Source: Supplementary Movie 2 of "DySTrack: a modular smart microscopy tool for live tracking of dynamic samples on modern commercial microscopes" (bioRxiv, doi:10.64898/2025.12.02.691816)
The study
The authors present software that analyses a quick low-resolution prescan during a time lapse and sends new stage coordinates to the microscope before each high-resolution scan. One test sample is the posterior lateral line primordium, a migratory group of cells in the zebrafish embryo.

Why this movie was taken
It is the multi-position example. Three living, anaesthetised transgenic embryos (dechorionated at 30-36 hpf, mounted on their sides in agarose, 28°C) were imaged in one session. The label is cldnB:lyn-EGFP, a membrane-targeted EGFP (grey in these frames, although the legend says green). Each of the three rows is one embryo, shown as a maximum z-projection. The live position corrections were reverted afterwards, so each rectangle is drawn at its actual position along x; the vertical placement of the rows does not reflect positions in the dish. Black areas were not imaged at that time point. One frame per 10 min, about 14.5 h by the printed clock. Scale bar 50 µm. Images downsampled 2x and JPEG compressed.

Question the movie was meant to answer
What are the position and appearance of each primordium over time, and where does it lie within its imaged field?

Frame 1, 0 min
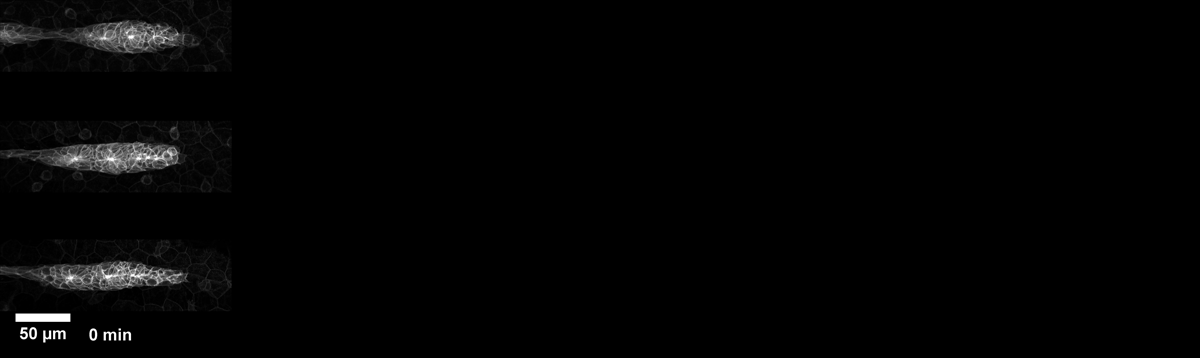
The posterior lateral line primordium is a cohesive group of roughly a hundred cells that travels under the skin from behind the ear toward the tail tip, seeding the sense organs that detect water flow. From other work, its cells follow the chemokine Cxcl12a using Cxcr4b in front, while Cxcr7b (Ackr3b) at the rear removes the ligand, so the group makes its own gradient. Wnt keeps leading cells mesenchyme-like; FGF drives trailing cells to constrict apically into rosettes, which are deposited as proneuromasts linked by thin interneuromast chains. This session asks where each of three primordia goes, how it changes, and whether the moving field keeps up.

All three are already organised for migration. Lyn-EGFP outlines packed cells in bodies roughly 110-140 µm long, with radial cells converging on bright foci, the gathered apical membranes of rosettes. Faint, thin protrusions extend from the tapered front, and a stalk trails behind, so the tail probably lies ahead of the pointed end. In the top embryo a narrow neck separates the body from cells behind, perhaps recently deposited. A few rounded cells, notably near the middle embryo's tip, may be dividing. Large, dim polygonal skin cells surround each group. Speed cannot be judged yet.

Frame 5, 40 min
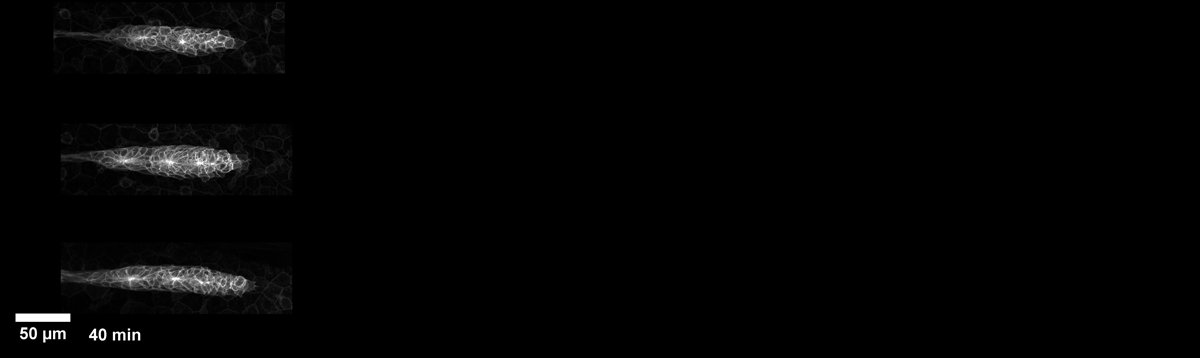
All three primordia are migrating as cohesive groups toward the presumed tail. The drawn field positions cannot be used to time them: the middle and bottom fields sit at the same place in every frame, which separately tracked embryos should not, and the skin jumps in opposite steps in the top and bottom embryos. I therefore measure against each embryo's own skin, assuming it is nearly still. In 40 min the top and bottom groups advance about 52 µm (1.3 µm/min) and the middle group about 70-80 µm, or 1.8-2 µm/min. This is real migration past the tissue: a rounded skin cell beside the middle embryo's tip at the start now lies well behind it. The top embryo's stop-and-jump steps are shared by its skin, so they don't show pulsatile crawling.

In the middle and bottom groups, the two rearmost rosette foci have spread from about 32 to 40 µm apart. The trailing rosette is thus slipping behind, probably an early step toward deposition, while leading bright membranes resolve into more distinct foci, consistent with new apical constriction. The bottom group's tip cell rounds at 10 min and another at 40 min, probably mitoses, though I see no clear daughters.

The top embryo's wider trailing cells have dropped out of view, leaving a thin stalk, which supports their having been deposited. Each tip stays about 30-43 µm behind the leading edge of its field.

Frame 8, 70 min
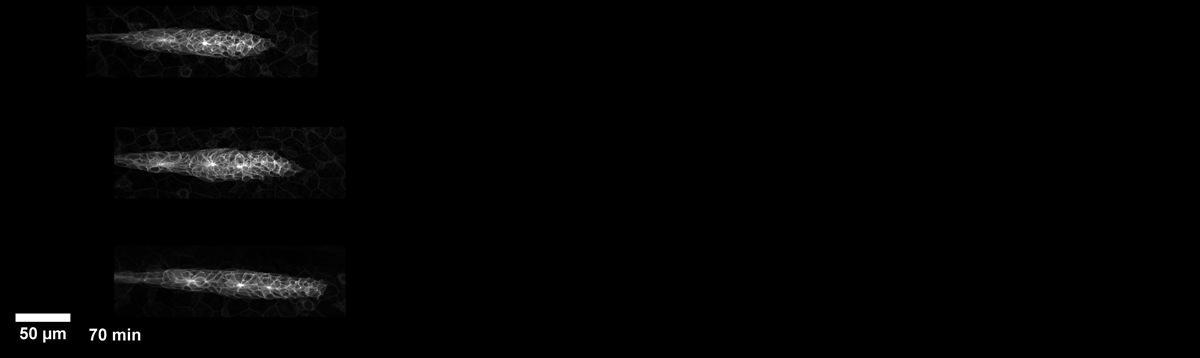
All three primordia keep crawling tailward while the trailing rosette falls further behind. In the middle and bottom embryos, the gap between the two rearmost apical foci grows from about 40 to 44-45 µm. The middle group's rear rosette is becoming a narrower lobe, with elongated cells bridging to the wider body. It advances about 33 µm while the next rosette covers 38 µm, so it is slowing rather than stopping; nothing has been deposited yet. Weaker forward pull as cells become epithelial is a likely cause.

The top group's jumps disappear when measured against its skin cells: it moves a steady 1.2 µm/min or so.

The middle front changes from blunt to tapered with a fine protrusion. The bottom tip cell that was round at 40 min is no longer round at 50 min, fitting completed mitosis, though daughters cannot be identified. The bottom primordium now sits nearer the front of its field, with only about 18 µm ahead.

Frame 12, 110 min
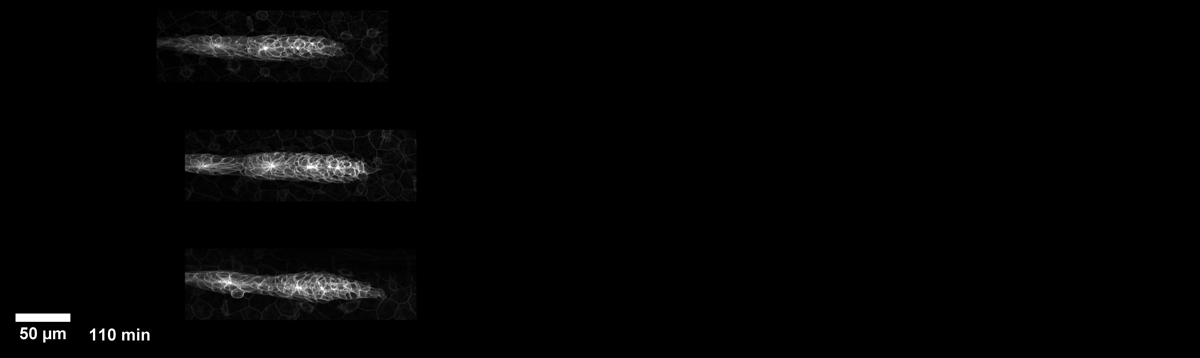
The middle and bottom primordia are now shedding their rear rosettes. In the middle group the gap between the two rearmost apical foci widens steadily from about 44 to 60 µm, and in the bottom group from about 43 to 63 µm. A narrow waist of elongated cells now separates each rear lobe from its body. The even widening suggests gradual lagging under maintained adhesion, not an abrupt break. The rear rosettes still travel roughly 35 µm while the next ones cover about 52 µm, so deposition is incomplete.

The top group is at an earlier stage: its gap grows only from about 37 to 43 µm. Its skin cells show almost no net drift, confirming real migration at about 1.3 µm/min.

At the middle front, a long pointed extension appears at 80 min, then retracts; the bottom front becomes tapered. A cell rounds beside the bottom group's rear rosette, possibly entering mitosis.

The bottom primordium regains about 30 µm of space ahead, while the middle's trailing rosette nears its field's rear edge.

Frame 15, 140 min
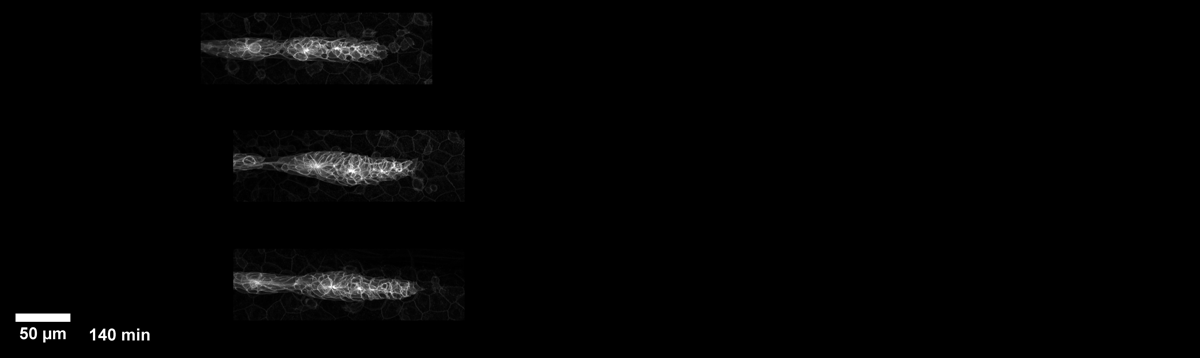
The middle primordium has nearly completed a deposition. The gap between its two rearmost apical foci reaches nearly 70 µm at 120 min, where the rear rosette advances only 6 µm against 13 µm for the next. That focus then leaves the field, so whether the rosette stops cannot be seen. Its waist thins to a strand a few micrometres wide, probably the start of an interneuromast chain: adhesion persists while the compact, teardrop-shaped body keeps pulling ahead. A rounded cell sits behind the strand at 140 min, perhaps in mitosis.

Deposition is slower in the bottom embryo, whose gap grows only from about 66 to 70 µm; the rear rosette is still carried forward about 22 µm in 30 min. The cell rounded beside it at 110 min is no longer round at 120 min, consistent with division. The top embryo now develops its own waist, its gap reaching just over 50 µm. Its apparent stall at 140 min is shared by the skin, so it reflects where the field was drawn, not the cells; relative to skin, it still advances about 1.3-1.4 µm/min.

All three fronts have about 40 µm of field ahead.

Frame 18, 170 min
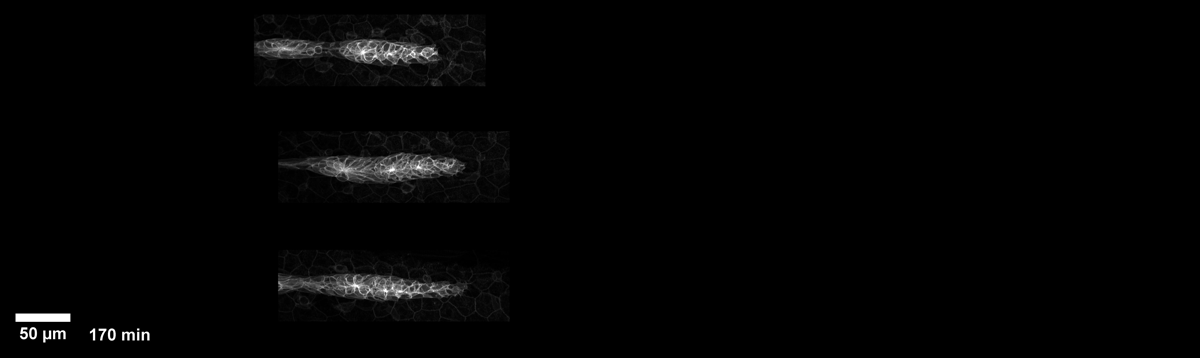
The top primordium is now stretching away from its rear rosette while the middle one begins a second round. In the top embryo the gap between the two rear apical foci grows from about 50 to 70 µm, and the waist thins to a few strands. Relative to skin, the body still advances about 1.3-1.4 µm/min and the rear rosette about 0.8, so it remains dragged rather than settled. One rounded cell at the front of its rear lobe (160 min) is replaced by two smaller rounded cells (170 min), probably daughters: lagging cells still proliferate.

The middle group's strand persists as its deposited lobe leaves view. Its new rear focus then lags, the gap to the next growing from about 30 to 43 µm after 150 min, probably because this rosette now occupies the low-traction rear.

The bottom front sends out a slender extension at 150-160 min, and the body becomes narrower; its rear focus exits the field before deposition can be confirmed. All three keep about 40 µm ahead.

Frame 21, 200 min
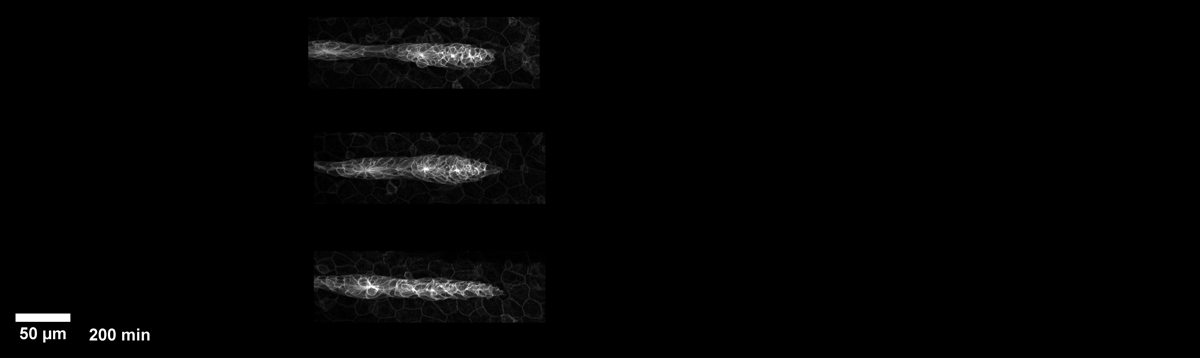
Deposition continues in the top embryo and a second round is building in the middle and perhaps the bottom one, as each body pulls ahead of its rear rosette. In the top embryo the gap between the two rear apical foci grows steadily from about 70 to nearly 90 µm, spanned by a longer bridge of stretched cells, probably future interneuromast cells. Its fast apparent advance is shared by the skin, so it belongs to the drawn field position, not to the cells. Against skin, the body moves about 1.1-1.2 µm/min and the rear rosette about 0.7, against 0.8 before, so the rosette is slowing only slightly and is not yet anchored.

The middle group's second rear rosette falls back from about 43 to more than 50 µm behind the next, and the connecting cells elongate lengthwise. In the bottom embryo, the rear visible focus slips from about 100 to 120 µm behind the tip, suggesting its own new round.

A conspicuously round cell at the top group's front at 180 min is gone by 190, probably a mitosis. The middle front extends a dim pointed tip at 200 min. All three keep about 40 µm of field ahead.

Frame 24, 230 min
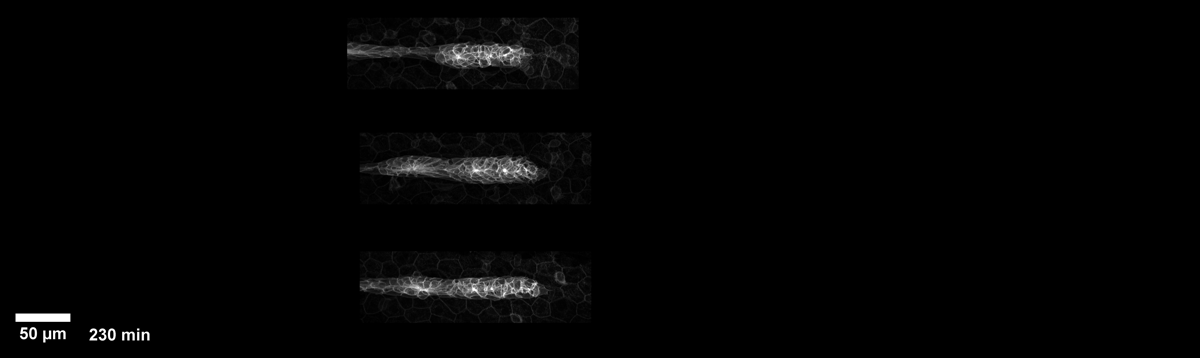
The middle and bottom primordia are still stretching away from their second rear rosettes, but not evenly. Against nearly stationary skin, the middle body moves about 1.4 µm/min. Its rear rosette keeps almost the same pace, so the gap between the two rear apical foci grows only from about 52 to 56 µm: separation has slowed, probably because intact cell adhesion still tows the rosette.

In the bottom embryo, that gap widens from about 39 to 46 µm, mostly by 210 min, supporting a new deposition round. Two rounded cells flanking its rear focus at 200 min are no longer distinct at 210, perhaps after division. Its front meanwhile changes from tapered to blunt, shortening the rear-focus-to-tip distance to about 110 µm; the earlier increase to 120 µm was therefore partly front extension.

The top group's rear rosette leaves view, so its settling cannot be tested, while a thin cell bridge still trails the compact body. All three keep about 40 µm of field ahead.

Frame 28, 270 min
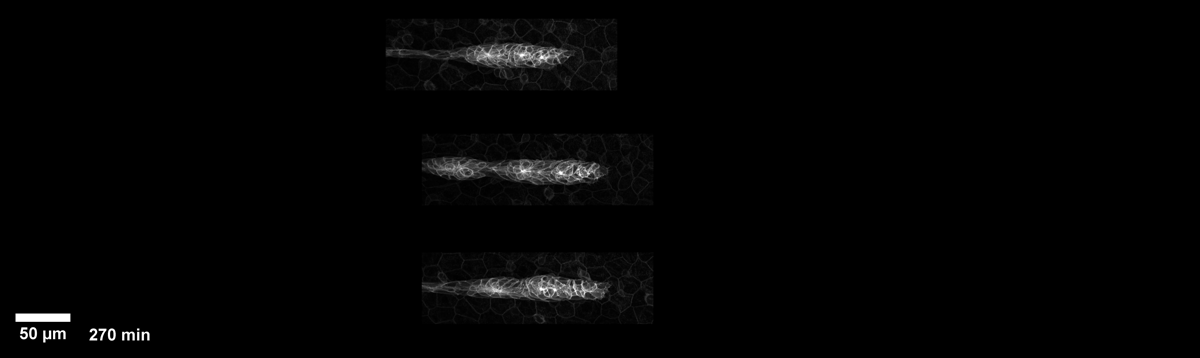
The three primordia show that deposition proceeds in bouts. In the middle embryo the waist behind the body narrows to roughly half its width and the rear rosette becomes a distinct spindle-shaped lobe. Yet the gap between the two rear apical foci stays near 55-60 µm, so the connecting cells are probably rearranging into a chain while still towing the rosette. Relative to skin, this body advances about 1.2-1.3 µm/min. A large rounded cell over its next rosette at 260 min is indistinct at 270, perhaps a mitosis.

The bottom embryo's gap peaks near 50 µm and returns to about 43-47 µm, so the earlier widening did not continue into deposition. Trailing cells behind this rosette thin into fine strands, while a dim, broad protrusion extends from the front at 240-250 min and then shortens. Measured against its skin, this group migrates at only about 0.9-1.0 µm/min, slower than the other two, perhaps because the reunited rear rosette is being towed.

The top group, about 1.4 µm/min against skin, tapers at its formerly blunt front as its bridge thins further. All three keep about 40 µm of field ahead.

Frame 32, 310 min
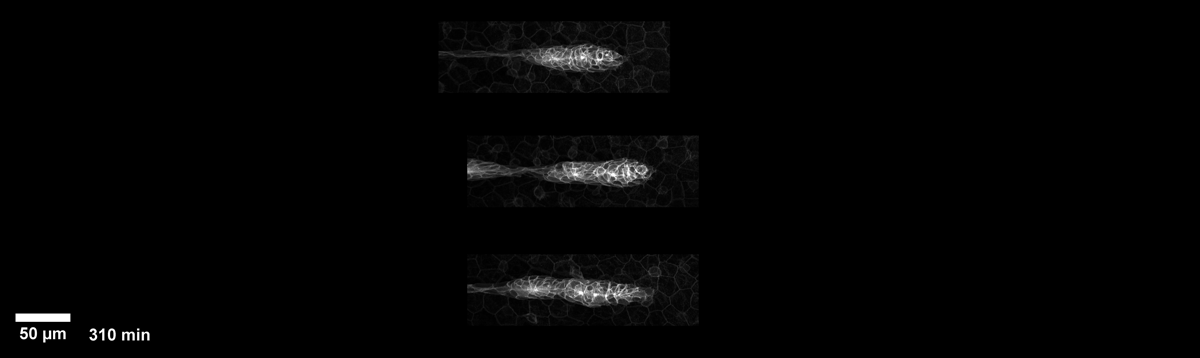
The middle primordium is now depositing its second rosette. Its rear rosette had kept pace until about 270 min, but the gap between the two rear apical foci then widens from about 59 to nearly 70 µm by 280 min, to about 80 by 290 and roughly 90 by 300. Measured against skin, the body holds about 1.4 µm/min while the rear rosette moves only about 10 µm in 30 min. The body did not speed up, so the rosette probably lost its own traction. The connecting cells stretch into a strand a few micrometres wide instead of breaking, as expected of future interneuromast cells. By 310 min the field cuts off the rear focus. Two conspicuously rounded cells near the front may be entering mitosis.

The top group stays compact at about 1.1 µm/min against its skin, as its trailing bridge thins to a fine chain. The bottom group's rear gap stays near 40 µm, so this rosette is still carried along. All three keep about 40 µm of field ahead.

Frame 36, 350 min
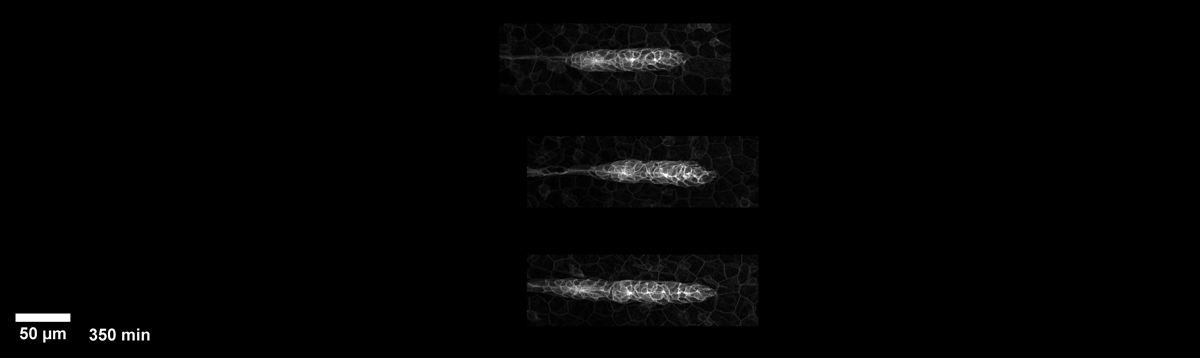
The three primordia are between depositions, and each is lengthening as its front outruns its rear. In the middle embryo the tip moves about 1.3 µm/min relative to skin but the rear rosette only about 1.0, so the rear-focus-to-tip distance grows from about 71 to 84 µm. In the bottom embryo it grows from about 107 to 120 µm, while the two rear foci stay 42-46 µm apart. The extra length therefore lies in the front half, and the leading membranes there resolve into a row of apical foci, consistent with new rosettes assembling. The top body also lengthens, from roughly 85 to 110 µm, and narrows, so stretching or cell rearrangement probably contributes besides division.

In the middle embryo the deposited lobe leaves view, and its link becomes a chain of a few elongated cells. The foremost rounded cell is gone by 320 min, fitting a mitosis. A sharper boundary now marks the bottom rear rosette, but it is still carried along. All three keep nearly 40 µm of field ahead.

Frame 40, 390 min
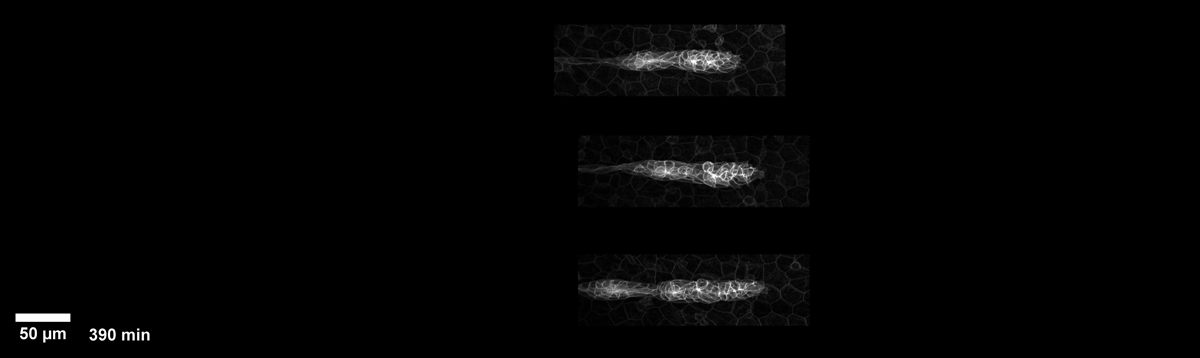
The bottom primordium has started a new deposition, while the top and middle ones show only a slight lag at the rear. In the bottom embryo, the rear rosette had been towed along for over an hour with its focus about 40-45 µm behind the next. Now it advances only about 33 µm while the next rosette covers about 45, so the gap reaches about 55 µm. A tight waist of lengthwise-stretched cells separates it from the body, though it is still being dragged.

In the top group the gap between its two rear foci grows from about 34 to 42 µm as a shallow waist forms, while its front two foci draw together late on, compacting the leading part. Relative to skin, its tip moves about 1.1 µm/min.

The middle group's gap widens modestly, from about 38 to 45 µm. Its apparent near-pause at 380-390 min comes from the drawn field position: against its own skin the tip still gains about 10 µm in those 10 min, or roughly 1.0 µm/min over the interval. Several of its cells are conspicuously rounded at 390 min, one bulging from the body's edge, probably entering mitosis and replenishing cells lost by deposition. All three keep about 40 µm of field ahead.

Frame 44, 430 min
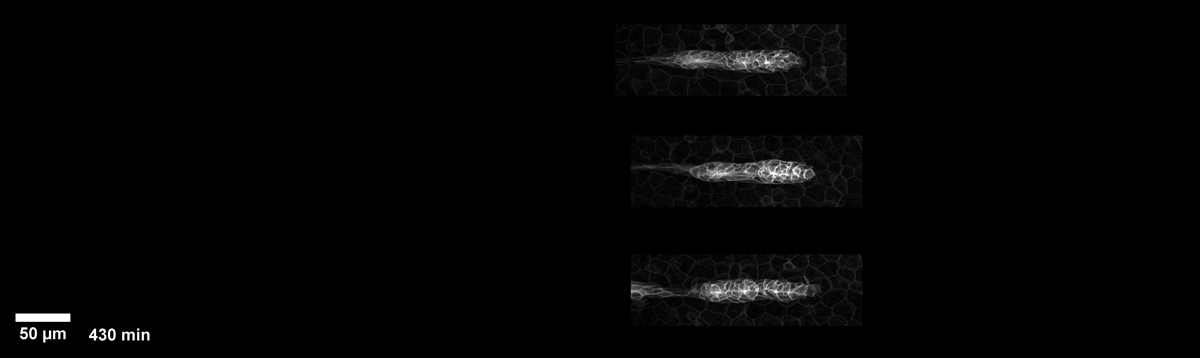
The bottom primordium is now the furthest into deposition. Its body keeps moving about 1.1-1.2 µm/min against skin, and the constriction behind it stretches from a short waist into a narrow strand roughly 30 µm long as the gap between the two rear foci grows from about 56 to 75 µm. The rear rosette reaches the field edge, so whether it settles cannot be seen. The intact strand shows that adhesion holds while the lobe lags.

The top group's slight lag does not become a separation: its two rear foci dip to about 37 µm apart and return to just over 40. Its two front foci separate from about 15 to 22 µm, undoing the earlier compaction. Relative to skin, it still advances about 1.2 µm/min.

The middle group is the slowest now. Against its own skin its tip covers only about 31 µm in 40 min, roughly 0.8 µm/min, though the drawn field suggests more. Its rear gap widens from about 45 to 52 µm, an early lag. The bulging rounded cell is no longer distinct by 410 min, perhaps divided. A pointed extension appears at the front at 400 min; by 430 the front is blunt and its tip cell round, possibly entering mitosis, which fits the slower advance of the tip. The front usually keeps about 40 µm of field ahead.

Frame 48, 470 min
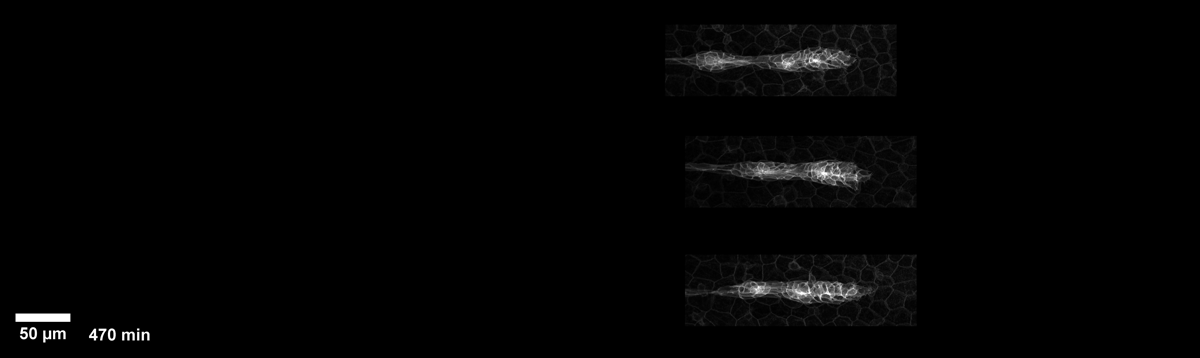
The top and bottom primordia are now losing their trailing rosettes. In the top embryo the lag becomes a real separation: the gap between the two rear apical foci grows from about 44 to 63 µm, as the waist is drawn into a narrow bridge of lengthwise-stretched cells. Against skin, that rosette advances about 23 µm, slowing to some 4 µm in the last 10 min, while the tip covers about 53, so it is losing its traction step by step.

The bottom group's deposited lobe leaves the field, and its new rear rosette soon lags. The gap holds near 26-30 µm until 460 min, then reaches about 40 as the rosette slows and a waist appears. A rounded cell there at 430-440 min is later indistinct, possibly after division.

The middle gap stays near 45-52 µm, then reaches about 56 as its waist thins. Its round tip cell is gone by 440 min, and the blunt front becomes ragged, with two pointed extensions, consistent with renewed protrusion; its tip moves about 1.0 µm/min against skin, a little faster than before. All three keep about 35-45 µm of field ahead.

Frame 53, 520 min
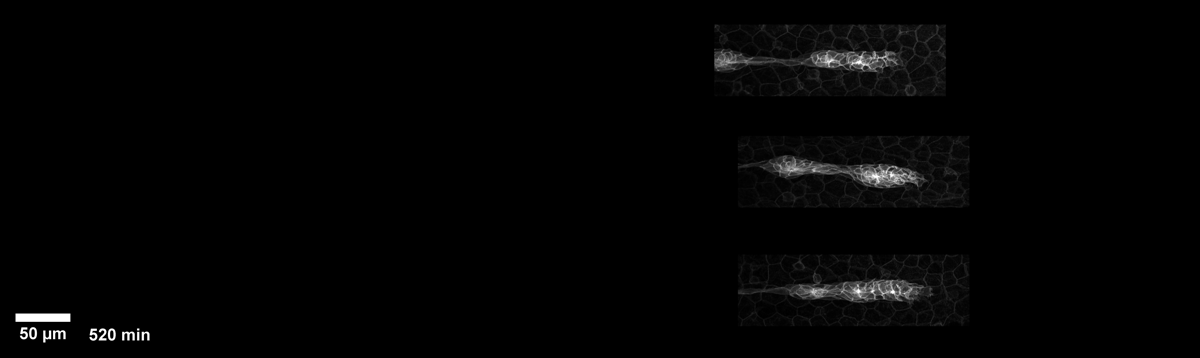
The top and middle primordia are now shedding a rosette each, while the bottom one has taken its rear rosette back in tow. In the top embryo, the gap between the two rear apical foci grows from about 63 to 94 µm, and the bridge thins to a few strands as the rear lobe reaches the field edge. Against skin that rosette moves less than 10 µm and has stopped by about 500 min.

The middle group's long lag becomes deposition. Its gap widens steadily from about 56 to 76 µm, and the rear lobe becomes a compact, spindle-shaped proneuromast. Against skin it moves about 20 µm, slowing to 2-4 µm per 10 min, so it has nearly settled, probably through lost traction.

The bottom group's gap rises to about 45 µm by 480-490 min, then eases to about 41, and the rear rosette again covers as much ground as the next one, about 47 µm each, so its near-stop by 470 was only temporary. A small cell beside it barely moves as the body slides past, confirming migration at roughly 0.9 µm/min. A conspicuously round cell in its rear rosette at 480 min is gone by 490, probably a mitosis. All three keep about 40 µm of field ahead.

